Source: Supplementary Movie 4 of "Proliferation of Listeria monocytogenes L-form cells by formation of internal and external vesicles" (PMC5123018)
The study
The authors work with a stable L-form of the bacterium Listeria monocytogenes (derived from strain EGDe), that is, cells that live and multiply without a cell wall. They use live imaging and other methods to ask how such cells proliferate.

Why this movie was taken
It is part of the basic time-lapse description of growing L-forms. Cells from liquid culture were spun gently onto a glass-bottom dish, overlaid with soft agar medium to limit passive movement, and kept at 32 °C on the microscope. There is one panel, in greyscale, apparently phase contrast, with no fluorescent marker mentioned for this movie; cell cytoplasm looks dark against the grey medium. The subject is the large cell near the centre; the other objects in the field are not identified by the paper. A clock at top left runs from 0 h to 24 h. The file has about 362 distinct images; the exact interval is not stated. Scale bar 5 µm.

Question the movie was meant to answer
How do the size, outline and interior of a single L-form cell change, if at all, during prolonged incubation?

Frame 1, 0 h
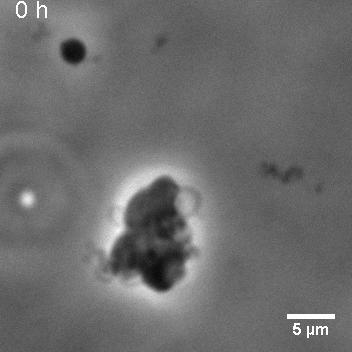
The central Listeria L-form lives with only its cytoplasmic membrane between cytoplasm and medium. Walled Listeria are rods about 0.5 µm wide and 1 to 2 µm long, shaped by peptidoglycan and split by the FtsZ-based division machinery. Without a wall, the membrane and any internal vesicles set the shape, osmotic balance must be held by the medium, and work on other L-forms suggests that excess membrane synthesis, raising surface area relative to volume, can drive shape change and proliferation without FtsZ. The movie asks what a day of growth at 32 °C does to one such cell, held under soft agar.

At the start this cell is already a giant, roughly 12 µm long and 8 µm across, and lobed rather than spherical, so it probably carries more membrane than a sphere of its volume needs, or consists of several adhering bodies that phase contrast cannot separate. Its cytoplasm is unevenly dense: the lower lobe is darkest, while paler patches inside may be vesicles with dilute contents. A pale, thin-rimmed vesicle on its flank appears to hold little cytoplasm. The dense round body nearby, about 2.5 µm wide, could be a small spherical L-form. Growth cannot yet be judged from one frame.

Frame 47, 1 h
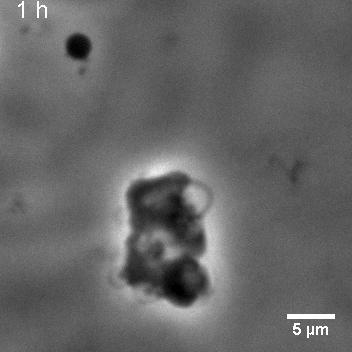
The L-form is reorganising its interior while spreading modestly, from about 12 to 14 µm long. Phase-pale compartments have opened gradually in the upper and middle regions, the middle one enclosing a small dark body. These are probably internal vesicles, which large Listeria L-forms are known to accumulate (PMC3368840). Their paleness suggests contents more dilute than the surrounding cytoplasm; in that study the vesicles still held proteins and nucleic acids, so pale need not mean empty. Fusion of small vesicles or infolding of excess surface membrane could build them. Local thinning of the cell, or a slight focus shift, could also lighten these areas, so a larger outline does not yet prove added cytoplasm or membrane.

The boundary is being remodelled as well. The upper end pushed out a blunt knob early, kept it for most of the interval, then flattened, as a wall-less membrane could allow. The dense lower lobe has become rounder and more distinct, keeping open the possibility of several adhering bodies, but no separation is visible. The flank vesicle and the nearby dense sphere keep nearly the same size.

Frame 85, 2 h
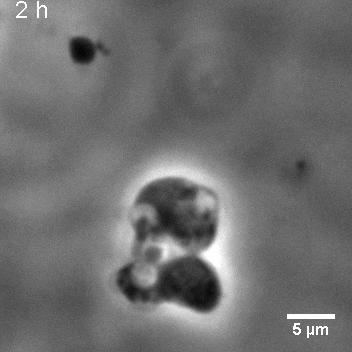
The L-form is resolving into two large, smooth bodies, an upper dome and a dense lower one. They are still joined along one flank by a chain of pale vesicles. Total length stays near 14 µm while width grows from about 9 to 11 µm. The pale middle region first brightened, then broke into smaller vesicles along that flank, while its opposite side became a cleft that now seems open to the medium. The large middle compartment I called internal may therefore be partly a gap between adhering bodies.

The upper body's angular corners rounded and its flank vesicle became flush with the outline, as expected if volume is filling slack membrane. The lower lobe widened steadily from about 5 to 6.5 µm, staying dark, which fits added cytoplasm better than dilution by swelling, although spreading or fusion with neighbouring material could contribute. The nearby dense sphere hardly changed size, weakly arguing against medium-wide osmotic swelling. Some of the final sharpening is probably focus. No body has separated, so this is not yet division.

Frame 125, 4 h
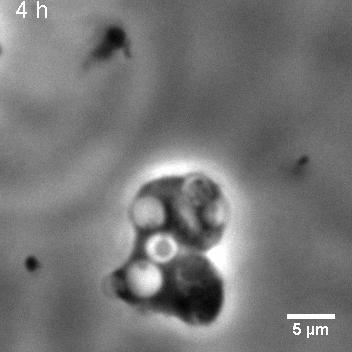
The L-form is consolidating as a connected body and filling with vesicles, not separating. Dark cytoplasm now continuously bridges the upper and lower bodies along one flank, probably because neighbouring bodies fused or a thin existing bridge filled. The cleft opposite has narrowed to a pale seam, and the gap has gradually rounded into a compartment around a body that stays about 1.7 µm wide. The gap may have been captured by surrounding membrane, though it may still connect to the medium.

The lower vesicle grows from about 2.7 to 3.8 µm and loses a small dark inclusion, through release, fusion or movement out of focus. Enlargement needs membrane as well as fluid, so membrane supply or vesicle fusion is likely. The upper body develops a grainy round vesicle, and total length reaches about 16 µm, so part of this growth is vesicle volume.

The nearby dense object tumbles and looks irregular, so my spherical L-form reading, and its use as an osmotic control, were unsafe.

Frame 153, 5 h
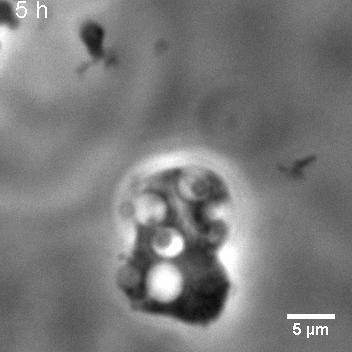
The L-form appears to seal its former gap into an internal compartment. The pale seam linking it to the outer cleft fades early, dark cytoplasm closes over it, and the enclosed body, about 2 µm wide, wanders from side to side within the fluid. It is therefore untethered, at least in this view, and probably moves by thermal motion. Engulfment of a neighbouring body, or of part of the cell itself, would explain this arrangement. The upper vesicle now also shows a distinct dark body inside.

The lower vesicle shifts inward and enlarges less than in the previous two hours. Small dark inclusions reappear along its edge and vanish again, so the earlier "loss" was probably just movement out of view.

At the pointed lower corner, a low-contrast sphere of about 2 to 2.5 µm that had already been bulging outside the dark cytoplasm now lies nearer the rounded outline, so it looks drawn in rather than budded off. A fainter sphere beside the upper flank comes and goes. The opposite flank's pale vesicle shows its thin outer rim briefly at the start, then loses it; it may be opening to the medium, or the rim may simply be too faint to see. Total length gains little, to about 16 µm, so remodelling outweighs growth.

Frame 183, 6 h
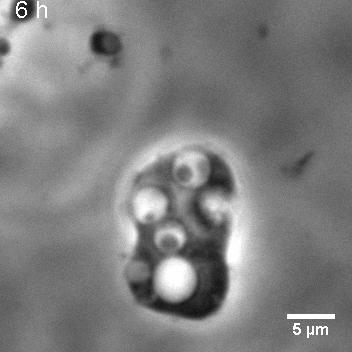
The L-form keeps turning into a sac of fluid-filled vesicles, then relaxes its outline abruptly at the end of the hour. The lower vesicle enlarges gradually from about 4 to 4.5 µm, so the slowdown I noted was temporary. As a sphere it would gain nearly half its volume, which needs fluid and new or fused membrane, although no fusion is visible. The compartment sealed from the gap stays near 3.3 µm, and its enclosed body still roams, so vesicles grow individually rather than swelling together.

The upper vesicle also holds mobile dark bodies, briefly two and then one clear sphere of about 1.5 µm. These may be small vesicles with denser contents, but their origin is unseen. One flank vesicle rounds into a deep pocket that still appears open to the medium.

In the last few minutes the upper end extends, the lower corners round and the waist beside the pocket flattens. Length, near 17 µm until then, reaches about 17.5 to 18 µm in a single 4-minute step. That is too sudden for growth; a slack envelope relaxing, perhaps as a local attachment gave way or the cell began to roll, fits better. The fused bodies remain connected, with no division.

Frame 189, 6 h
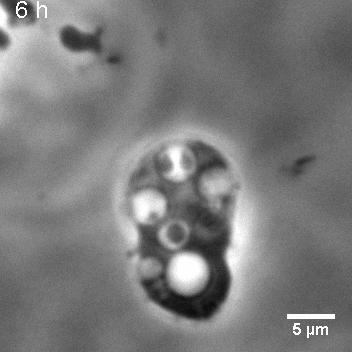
The L-form abruptly settles into a new shape, probably by rolling or flattening under the agar rather than by growing. Most of the change falls within about 8 of these 12 minutes, and every part changes together: the lower end narrows from about 10.7 to 9.6 µm and tapers, the upper dome broadens to about 11 µm, and a shallow notch sharpens on the flank below the pocket. Length gains only about 1 µm and the lower vesicle stays near 4.5 µm. With no wall to resist, cytoplasm and vesicles can shift together and the membrane follows; the sudden outline change just before belongs to the same movement. The notch is far too shallow to suggest division.

The flank pocket loses its bright contact with the medium in the same few minutes. Its mouth may have closed, but a turning cell would also bring the pocket's covering rim into view, and that rim was visible in earlier hours.

The upper vesicle now clearly shows two dense bodies on opposite sides. The second was already faintly present at its edge, so my "one clear sphere" was probably two. The compartment sealed from the gap turns less bright and its body still roams, whereas the small body in the side vesicle stays against its wall and may be attached.

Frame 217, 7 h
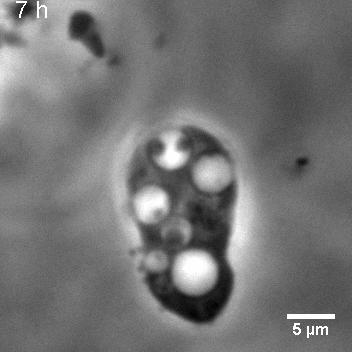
The L-form now holds its former flank pocket as a smooth internal vesicle, and it lengthens as this vesicle rounds up. The pale, irregular pocket becomes a sphere, from about 3.5 to 4.2 µm wide, with a thin rim between it and the medium. It may have sealed. However, this is the flank vesicle present since the start, which already had such a rim in the first hours, so it may never have been truly open. The small vesicles beside it fade as it rounds; they may have fused with it and supplied membrane, but no merger is visible and they could have moved out of focus.

The compartment sealed from the gap keeps its diameter near 3.2 µm, but its lumen stays dimmer than before and now often shows as a thin pale shell around the roaming body. Fluid may have been lost to the cytoplasm, or the body and cytoplasm above may cover more of it.

Length rises from about 18.7 to 20.6 µm, mostly by steady advance of the upper end, while the dome stays near 11 µm wide. The lower vesicle enlarges only slightly, so cytoplasm, vesicle filling and redistribution could all contribute. The bodies in the upper vesicle shift but stay inside, and the notch does not deepen: the cell is still elongating and storing vesicles, not dividing.

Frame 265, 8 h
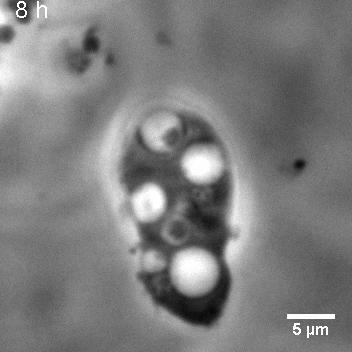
The L-form keeps elongating as one connected sac, from about 20.6 to 22.5 µm, while its width barely changes. The upper dome advances and the lower tip stays nearly in place, now with angular corners that a wall-less membrane would hold only if slack or locally adhering. The lower vesicle widens from about 4.7 to 5.1 µm, so both fluid filling and membrane supply probably continue. The former pocket stays a smooth, closed sphere near 4.4 µm, so whatever its history it is now an internal vesicle.

The enclosed bodies remain mobile. In the upper vesicle, the paired bodies give way to one clear sphere of about 1.7 µm, with only a brief hint of the second, which may have moved out of view. The side vesicle's small inclusion appears at different places, weakening my idea that it was attached. The compartment sealed from the gap persists near the middle as a thin pale shell around its dense body, still about 3.2 µm wide, so it has neither reopened nor fused with its neighbours. A faint streak extends from it, perhaps a membrane tubule. A small speck appears at the waist; whether it budded there is unclear, and the notch does not deepen.

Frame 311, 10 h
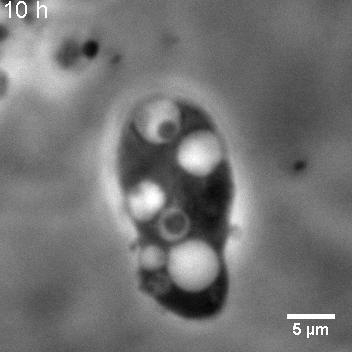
The L-form's growth slows but continues, and its envelope becomes rounder and probably more fully filled. Length rises only from about 22.3 to 23 µm and width to nearly 12 µm. The upper dome advances while the lower tip draws in slightly and its sharp point becomes blunt. This rounding fits slack membrane being filled, or release of a local attachment.

Most large vesicles enlarge only slightly; the lower one reaches about 5.3 µm. The shell-like vesicle near the middle, which is the compartment formed from the gap, keeps its diameter of about 3.2 µm and its central dense body, so unlike its neighbours it is not filling. Its streak gradually fades, so a tubule remains unproven. A tiny grainy vesicle beneath the former pocket disappears early, by unseen fusion or movement out of focus.

The upper vesicle again shows two bodies before returning to one, confirming that the second had only moved out of view. The waist speck does not grow, and nothing visibly separates.

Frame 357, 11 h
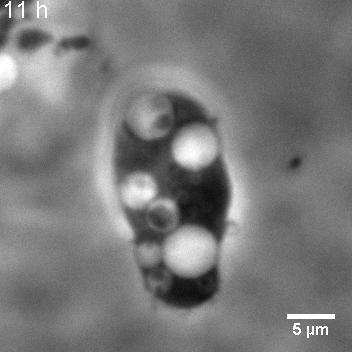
The L-form reaches its greatest length, about 23.5 µm, early in this interval, then contracts slightly to about 22.7 µm, mainly late, while its vesicles keep filling slowly. The lower end draws in and narrows from about 9 to 8 µm and its angular corner rounds off. A released attachment or rolling under the agar could explain this, so it need not mean lost volume. Small specks appear at that corner and nearby membrane, perhaps shed vesicles, but no detachment is visible.

Inside, the lower vesicle widens from about 5.3 to 5.7 µm, partly by flattening, since its projected area gains only about a tenth. It now fills most of the cell's width there. The shell-like vesicle keeps its size, but its dense body moves off-centre, exposing a wider pale lumen on one side; the body still roams, as it has since the gap closed. Near the lower tip, a second vesicle with a dense core becomes clearer, though it was faintly present before. Nothing visibly divides.

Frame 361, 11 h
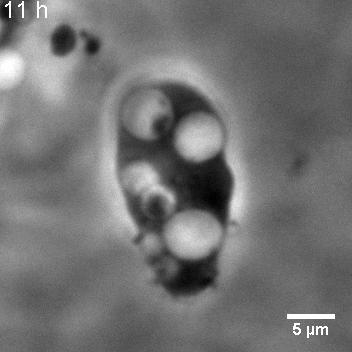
The L-form lurches toward its dome within about 8 minutes, drawing its dense end in, probably because a hold on its surroundings gave way and the cell tilted or rolled. Length stays near 22.5 µm because the dome advances about 1 µm as the opposite end retreats, narrowing there from about 8 to 6 µm. Short knobs now roughen that end and one flank. They look attached, so my "shed vesicles" may be folds or small protrusions of membrane left slack as the end narrows, or retraction fibres at adhesion points. The waist speck stays put as the cell slides past, so it probably sits in the agar or on the glass rather than growing from the cell.

The interior changes in the same minutes. The lower vesicle turns oval, about 6 µm long, and the former pocket broadens to about 5 µm. A vesicle is unlikely to fill so fast, so tilt, a new focal level or squeezing by the envelope is likelier than growth. The side vesicle dims and becomes partly overlapped by the shell-like one, whose lumen brightens, as expected if they now lie at different depths. Nothing divides.

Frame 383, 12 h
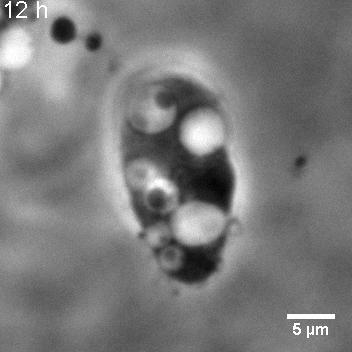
The L-form stops gaining size and keeps drifting toward its dome: its dense end retreats by over 1 µm while the dome advances slightly less, so length eases to about 22 µm. That end becomes smoother, and a small speck now lies about 1 µm outside it, perhaps membrane left behind at an adhesion point. The flank knob hardly moves as the cell passes, which also favours attachment to glass or agar over active budding.

The large vesicles return to about the profiles they had before the lurch, with the lower one still oval and the former pocket near 4.8 µm. Their brief broadening was therefore mostly tilt or focal level, not filling followed by loss. The side vesicle continues to dim beneath the shell-like one; it may be sinking out of the focal plane or losing its contrast with the cytoplasm.

The shell-like vesicle's body changes sides and is briefly ringed by pale lumen, so it still moves freely. The upper vesicle's bodies also roam. Near the tip, a vesicle of about 2.6 µm now clearly encloses a dense core. Nothing divides.

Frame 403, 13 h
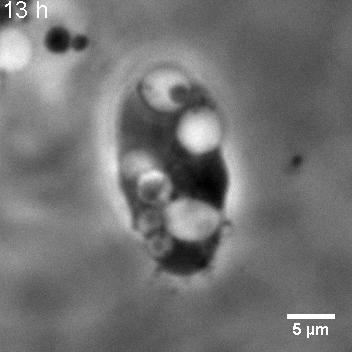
The L-form has stopped growing but remains mobile inside: its size barely changes (about 22 by 11.5 µm), while its contents continue to rearrange. The upper vesicle stays in place at first, then shifts about 2 µm toward the dome apex, most of it in one quick step followed by slow creep. The former pocket beside it hardly moves, so this is not whole-cell drift. Cytoplasm apparently yields enough to let a 5 µm vesicle slide; it now lies under the surface membrane, but does not visibly open or bud out. Its dense bodies travel with it and keep roaming, confirming they are enclosed.

The dense end draws in by a little under 1 µm and flattens, leaving thin spikes at its corners. The flank knob thins from a small loop to a spike without advancing with the end. This favours membrane pulled from adhesion points over vesicle budding.

The large vesicles hold nearly constant size, so last hour's shrinkage has not continued. The vesicle near the tip blurs, probably through focus. Nothing divides.

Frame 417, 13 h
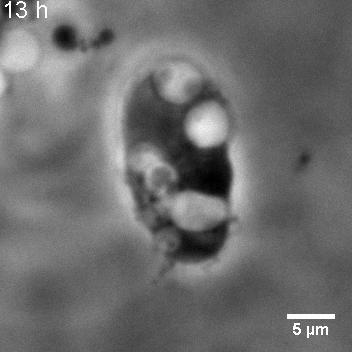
The L-form keeps drawing in its dense end, pulling thin membrane threads where it seems to hold on outside. That end retreats by over 1 µm and rounds off while the dome advances about half as far, so length eases to about 21 µm with unchanged width. A corner spike becomes a thread nearly 3 µm long, late in the interval; its far tip probably marks an adhesion point, though the thread could already have been present out of focus. The flank spike again lags behind, and the lower vesicle stretches into a lemon shape about 6 µm long, pointing toward it. Local tension or squeezing by the envelope could deform it without changing its volume.

The enclosed bodies still roam; the other large vesicles hardly change size.

Nearby, two touching dense bodies move apart but stay linked by a flexible, beaded thread, resembling pearled membrane tubes known from other lipid systems. Their identity is uncertain, and the central cell itself does not divide.

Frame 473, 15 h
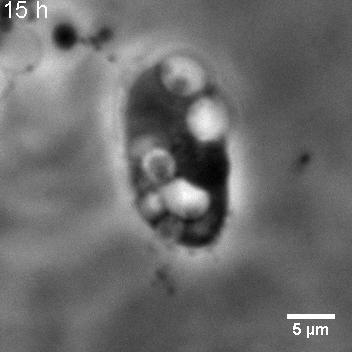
The L-form's largest internal vesicle seems to have been held stretched against the surface membrane, then let go. For most of the interval it is drawn out to about 6.4 by 3.8 µm and touches the flank near the spike. At about 15.5 h that end pulls in by nearly 2 µm within one 4-minute step, dark cytoplasm fills the space, and the vesicle shortens and thickens to about 5.1 by 4.3 µm. So sudden a change, with little loss of projected area, fits recoil better than emptying into the medium, though tilting could contribute. The flank spike fades about half an hour beforehand, so a failing attachment there may have prepared the release without triggering it directly.

The dense end retreats another 1.5 µm, faster than the dome advances, and the cell eases to about 20 µm. The corner thread no longer visibly reaches it: dark fragments stay about 3 µm outside, probably membrane left at an adhesion point, although a fine link could be unresolved. That is loss of a scrap, not division.

Beside the large vesicle, a bright round patch of about 2 µm emerges where the small grey flank vesicle has lain for hours, so it is probably that vesicle or a close neighbour changing contrast rather than a new bud. The side vesicle keeps fading behind the shell-like one.

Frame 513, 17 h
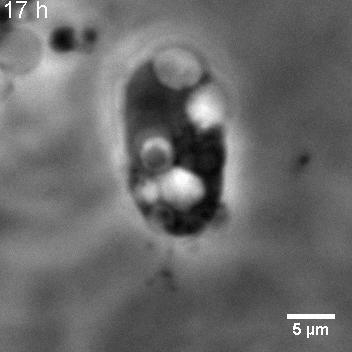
The L-form hardly changes in size, but a small grey body becomes visible on its flank near the dense end. At about 16.7 h it appears within one 4-minute step, where nothing bulged before, and then persists about 2 µm wide, touching the cell. A bleb, perhaps of membrane slackened after the attachment failed there, could be pushed out with dilute contents. Its sudden arrival at full size, however, suits a body that swung into view from beneath the cell, or a focus change, at least as well. It does not detach.

The dense end retreats another 1 µm or so while the dome advances slightly less, leaving the cell close to 20 µm long. The outlying fragments stay in place, supporting their being anchored remnants, though a fine link is still possible.

The side vesicle, about 4 µm wide for much of the day and dimming since about 12 h, is no longer seen by 17 h. It may have emptied, fused or left the focal plane; no opening or merger is visible. The largest vesicle rounds to about 4.8 by 4.4 µm, as expected once tension is released, with its small neighbour still beside it. The upper vesicle broadens from about 4.3 to 5 µm against the dome, probably flattened by the surface membrane, and still holds roaming bodies.

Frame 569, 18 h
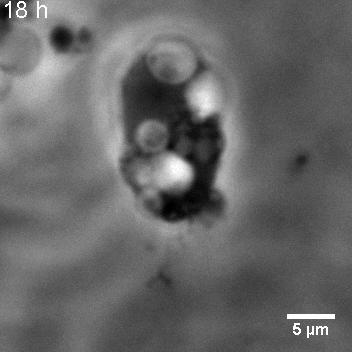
The L-form is roughening its surface and packing in more small compartments without gaining size. The low-contrast bleb near the dense end travels with the cell as that end retreats about 1.5 µm, and widens slightly to just over 2 µm with a broad grey base. This supports a bulge attached to the cell over a loose body that rolled into view, but it has no visible neck and does not detach. Late in the interval the opposite flank also pushes out a low corner beside the small vesicles, probably slack membrane displaced by them. The dome advances about 1 µm, leaving length near 19.5 µm.

The largest vesicle and its 2 µm neighbour become hard to tell apart, either overlapping or starting to fuse; no opening is resolved. Faint round patches emerge in the dense cytoplasm, perhaps new vesicles or ones coming into focus. The shell-like vesicle loses its bright crescent and becomes an evenly grey sphere, most simply because its roaming body moved across the lumen.

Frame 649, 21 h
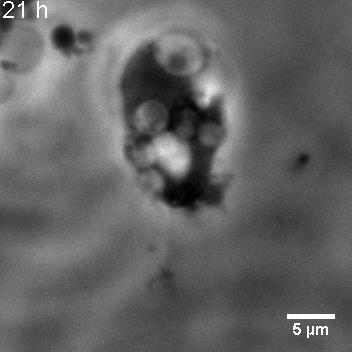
The L-form is shortening slightly and crowding its vesicles against the surface rather than growing. The dense end retreats about 1 µm while the dome barely advances, so length eases to about 18.5 µm with width near 11 µm. The upper vesicle, still near 5 µm with its roaming bodies inside, shifts about 1 µm outward and now bulges beyond the dark cytoplasm behind a very thin rim. This may be the start of extrusion, but it neither opens nor detaches.

Around 20.2 h several structures change together within about 10 minutes. The largest vesicle turns from a blunt to an elongated, two-lobed profile, its paler neighbour separates clearly from it, the cored vesicle near the tip sharpens, and the former pocket becomes indented by dark material. One small tilt or roll of the cell, as earlier in the day, would explain all of these better than separate squeezing or merging events. The neighbour's distinct outline also argues against the fusion I suggested.

Grey spheres in the dense cytoplasm persist and sharpen to about 2.3 µm, supporting real vesicles. The shell-like vesicle's crescent returns, confirming its body moved. The bleb near the dense end has darkened, so it may contain cytoplasm rather than the dilute fluid I proposed, unless it has simply come into better focus.

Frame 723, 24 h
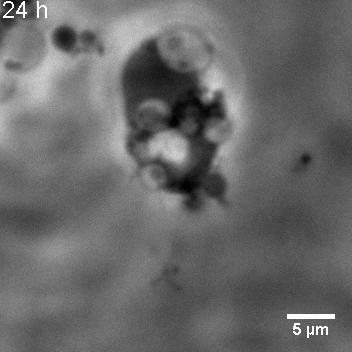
The L-form ends the day crowding its vesicles outward and gathering its dense end into rounded lobes, still without visible division. The bleb there gradually rounds into a dark sphere of about 2.7 µm, supporting cytoplasmic contents, while a smaller dark knob stands out beside it as the surrounding end draws in. Slack membrane rounding around cytoplasm could make both; they may be incipient daughter bodies, but both still touch the cell.

The upper vesicle broadens from about 5 to 5.7 µm and bulges further past the dome, its bodies still roaming. A flank vesicle also protrudes slightly, but neither visibly opens. The former pocket's bright space now merges with the medium, perhaps by reopening, though a thin rim could be unresolved. The largest vesicle becomes shorter and bean-shaped, probably squeezed, while a vesicle near the dense end again shows its core.

Overall, the cell grew from about 12 to 23.5 µm by 11 h, then shortened to about 19 µm. Its clearest lasting change is that it filled with internal vesicles. In other work on Listeria L-forms such vesicles are proposed to be the daughters, set free when the mother cell collapses (PMC3368840); here the mother stays intact and releases none.

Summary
This Listeria L-form has no wall, so its membrane and internal vesicles set its shape. At 0 h it was lobed, about 12 by 8 µm, possibly several adhering bodies. By 4 h dark cytoplasm bridged the two main bodies, and around 5 h the gap between them closed into a compartment enclosing a mobile body. That compartment persisted to 24 h at a nearly constant 3 to 3.5 µm, its body still moving. A flank vesicle present from the start, which had looked like an open pocket at 5–6 h, was a smooth internal vesicle by 7 h. The cell lengthened to about 23.5 µm by 11 h, while its largest vesicle grew from under 3 µm to above 5 µm. Vesicle filling, added cytoplasm and membrane, fusion and spreading may all have contributed; membrane synthesis was not measured.

Several changes came as sudden steps of minutes (near 6.1, 12 and 20.2 h), in which outline and vesicles altered together, probably as the cell rolled or lost an attachment. From 11 h the dense end retreated faster than the dome advanced. At 12–15 h it left thin threads and fragments, and the largest vesicle stretched, then recoiled within about 4 minutes at 15.5 h. A 4 µm side vesicle dimmed from about 12 h and was no longer visible by 17 h. By 24 h the cell was about 19 µm long, with vesicles bulging at its surface and dark lobes at its dense end. None was seen to separate as a daughter.

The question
The movie answers the descriptive question clearly for outline and interior, but partly for true size. Projected length nearly doubled between the 0 h and 11 h frames, and projected area roughly tripled; both then declined by 24 h. The outline went from lobed (0 h) to waisted (6 h) to a smoother elongated sac (11 h), then to a knobbly, bulging body (24 h). The interior filled with vesicles, obvious by 6 h, several holding dense bodies. One focal plane cannot give volume or separate growth from spreading, fusion or tilting. Being a single cell, it shows neither how typical this is nor completed proliferation. Other work proposes that internal vesicles are the daughters of Listeria L-forms, released when the mother collapses (PMC3368840); no collapse or release occurs here.

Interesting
One vesicle may be captured medium: the gap between two bodies rounded into a compartment by 5 h and stayed closed. Moderately sure, since a single plane can mimic sealing. The flank pocket is a weaker case, because it had a rim in the first hours and may never have been open. Add a membrane-impermeant dye before or after sealing; a captured vesicle should hold dye only if it was added before.

Dense bodies roam inside vesicles, for example in the upper vesicle from about 5 to 24 h. Enclosure is fairly certain, as they travelled with that vesicle at 13 h. They might be engulfed cells, internal progeny or inert membrane-bound material. In earlier work only a fraction of the vesicles inside Listeria L-forms was metabolically active before release (PMC3368840). Cytoplasmic GFP, DNA stain and a membrane-potential dye, imaged in 3D, could distinguish these; release and regrowth would test viability.

The retreating end pulled threads, and the largest vesicle was lemon-shaped at 13 h before recoiling at 15.5 h. Adhesion may tether the surface membrane and tension may reach internal vesicles. Moderately sure of adhesion, less of the vesicle link, since the flank spike had faded about half an hour before the recoil. Passivate the glass, or cut a thread by laser and watch for recoil.

